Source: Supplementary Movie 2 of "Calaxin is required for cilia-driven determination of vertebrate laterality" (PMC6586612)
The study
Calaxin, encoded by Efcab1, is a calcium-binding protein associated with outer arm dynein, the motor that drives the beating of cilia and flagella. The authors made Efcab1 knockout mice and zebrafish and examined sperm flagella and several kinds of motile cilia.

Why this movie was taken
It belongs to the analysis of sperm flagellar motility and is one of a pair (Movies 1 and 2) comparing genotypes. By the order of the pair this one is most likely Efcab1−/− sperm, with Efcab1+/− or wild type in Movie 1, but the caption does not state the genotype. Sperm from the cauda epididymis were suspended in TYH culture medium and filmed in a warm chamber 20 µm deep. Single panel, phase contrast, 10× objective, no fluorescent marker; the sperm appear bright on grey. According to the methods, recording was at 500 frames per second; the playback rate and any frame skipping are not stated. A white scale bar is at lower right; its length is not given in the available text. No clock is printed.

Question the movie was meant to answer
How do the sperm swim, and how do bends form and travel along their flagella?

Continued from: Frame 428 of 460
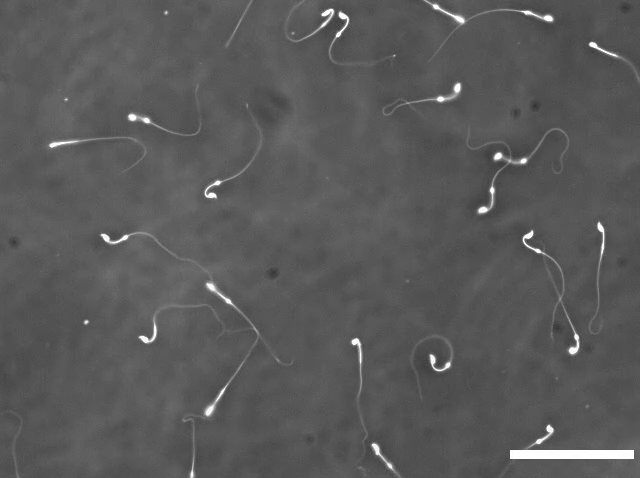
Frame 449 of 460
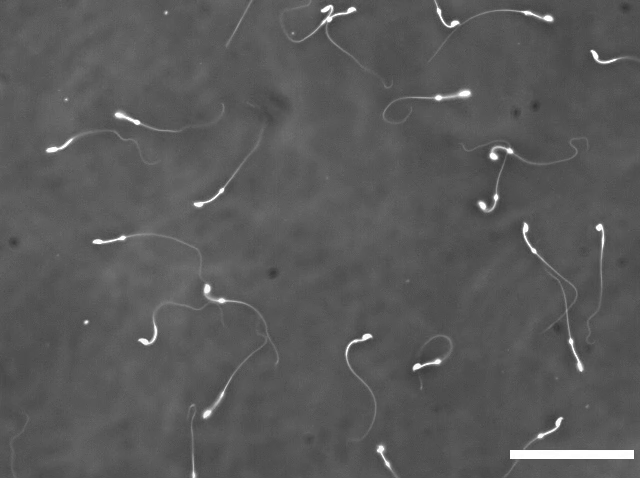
These axonemes can follow a long pause with a fast, full-sized bend. The long-straight sperm at lower centre loses its shallow bend near the head by about frame 439, then hooks its midpiece the opposite way by 449, with the opposing arch already in its principal piece. The bend I called its delayed start at frame 428 was therefore brief. Its dyneins can evidently drive a strong S-shaped wave, so the pause probably reflected failed or balanced initiation rather than lost motor function.

The looped neighbour opens its midpiece by about 445–448 while its principal-piece loop tightens, a tipward transfer of curvature. The lower sperm of the left crossed-tail pair holds its hook to about 441, is straight by 445 and curves slightly the other way by 449. In the trio, one hook releases by 442 and another only after 445, so neighbours still keep their own timing. The long arced sperm remains still.

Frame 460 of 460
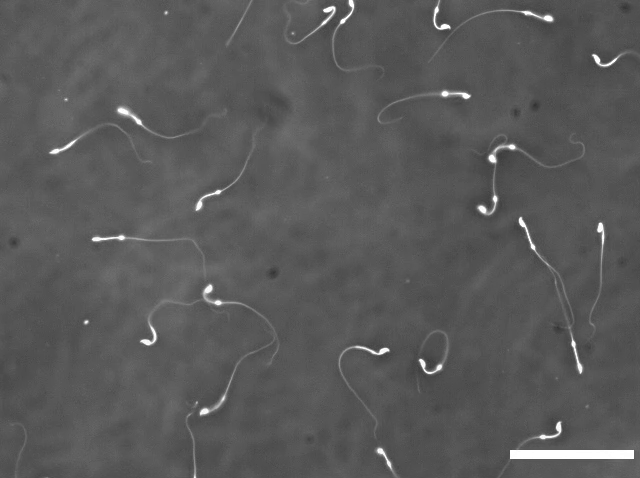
These axonemes end the movie still combining brisk handovers with uneven, biased beating. In the lower sperm of the left crossed-tail pair, the shallow midpiece curve straightens and then reverses within these 11 frames, while curvature of the original sign builds in the proximal principal piece. Opposing doublets have probably taken over near the head as the earlier sliding zone moves tipward. The lower-centre sperm opens its large hook and carries that arch into its principal piece, so the strong bend it made after its pause also propagates.

Not every cell alternates. The looped sperm re-bends its midpiece in the loop's direction, and the upper trio member straightens by frame 453 but curves weakly back to the same side, both consistent with biased sliding.

The long arced sperm remains still. Overall, bends form and travel in most cells but switching is irregular. Most sperm do gain ground over the whole movie, though the typical cell advances at about half the rate of those in the paired Movie 1. That difference fits impaired switching, but blaming missing calaxin still needs the genotypes.

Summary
Mouse sperm swim when dynein motors slide neighbouring axonemal doublets and structural constraints turn that sliding into bends. Unequal or alternating sliding should yield bends of opposite sign; the movie shows only the bends. Frames 1–460 last about 0.92 s if none were skipped.

Most flagella beat throughout, on two time scales. Midpiece hooks are slow: bends over 40° last typically 35 frames (70 ms), then often release within about four to eight frames (8–16 ms). Under these holds, short bends arise partway down the principal piece and run to the tip every 7–11 frames (14–22 ms) in several cells. Sperm that re-hook the same way repeat every 35–85 frames (about 6–14 Hz); where both directions alternate, a whole cycle can exceed 150 frames (about 3 Hz), although single out-and-back switches take about 25 frames (27–52, 268–294). Other midpieces pause nearly straight, and one recovers with a full-sized bend (449). One long arced sperm never moves.

Most sperm gain ground. The left-centre sperm advances headfirst by a little over half its length, and its tip leaves the dark spot soon after frame 200, so lasting tethering there is unlikely.

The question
The movie answers this well for this sample. Large bends form mainly in the midpiece, often with an opposite arch in the proximal principal piece, giving an S, and then travel to the tip (frames 20, 112–123, 239–268, 449–460). Small fast bends start farther down, in the principal piece, and travel independently. Midpiece switching is irregular: holds, straight pauses and same-sided bends recur (33–60, 79–101, 162–177).

In the paired Movie 1, measured the same way, midpiece bends over 40° last typically 8 frames and usually sweep on down the tail, and sperm advance about twice as far per frame. The present sperm therefore form and propagate bends but let go of midpiece bends late. This is what impaired switching would look like and fits the expected knockout, but it compares one movie with one movie and the genotypes are not stated. Biased beating and rolling out of plane are not in themselves abnormal: in other work, free-swimming mouse sperm beat asymmetrically and roll (PMC4354980). Tilt, the shallow chamber and the uncertain frame rate limit the values in milliseconds.

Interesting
1. Midpiece bends show a long hold and fast release while distal bends keep cycling. The hold is thus local to the midpiece, not a loss of motor activity in the whole axoneme. Opposing sliding near the head may have to cross a mechanical or regulatory threshold. Calaxin helps dock outer arm dynein in zebrafish sperm (PMC10139691), so weaker outer-arm force in the stiff midpiece could delay switching. The pattern is clear, the mechanism uncertain. Tracing curvature in genotyped sperm while viscosity and, in demembranated cells, ATP and calcium are varied would test it.

2. The looped sperm above the lower-right trio bends mostly one way and makes little headway, yet fully reverses at frames 413–428. Bias may redirect thrust into turning while leaving the opposing doublets functional. I am moderately sure of the bias, less so of its effect on progress. Longer tracking with calcium imaging, and calcium buffering, would test this.

3. Many sperm still carry the bead at the midpiece–principal-piece junction, including the advancing left-centre cell, and beads are also present in the faster sperm of Movie 1, so the bead does not prevent progress. It is probably a retained cytoplasmic droplet, and could still alter local stiffness or volume control. Identity is fairly likely, any effect speculative. Membrane staining, and waveform comparison of beaded and beadless sperm under altered osmolarity, would test it.

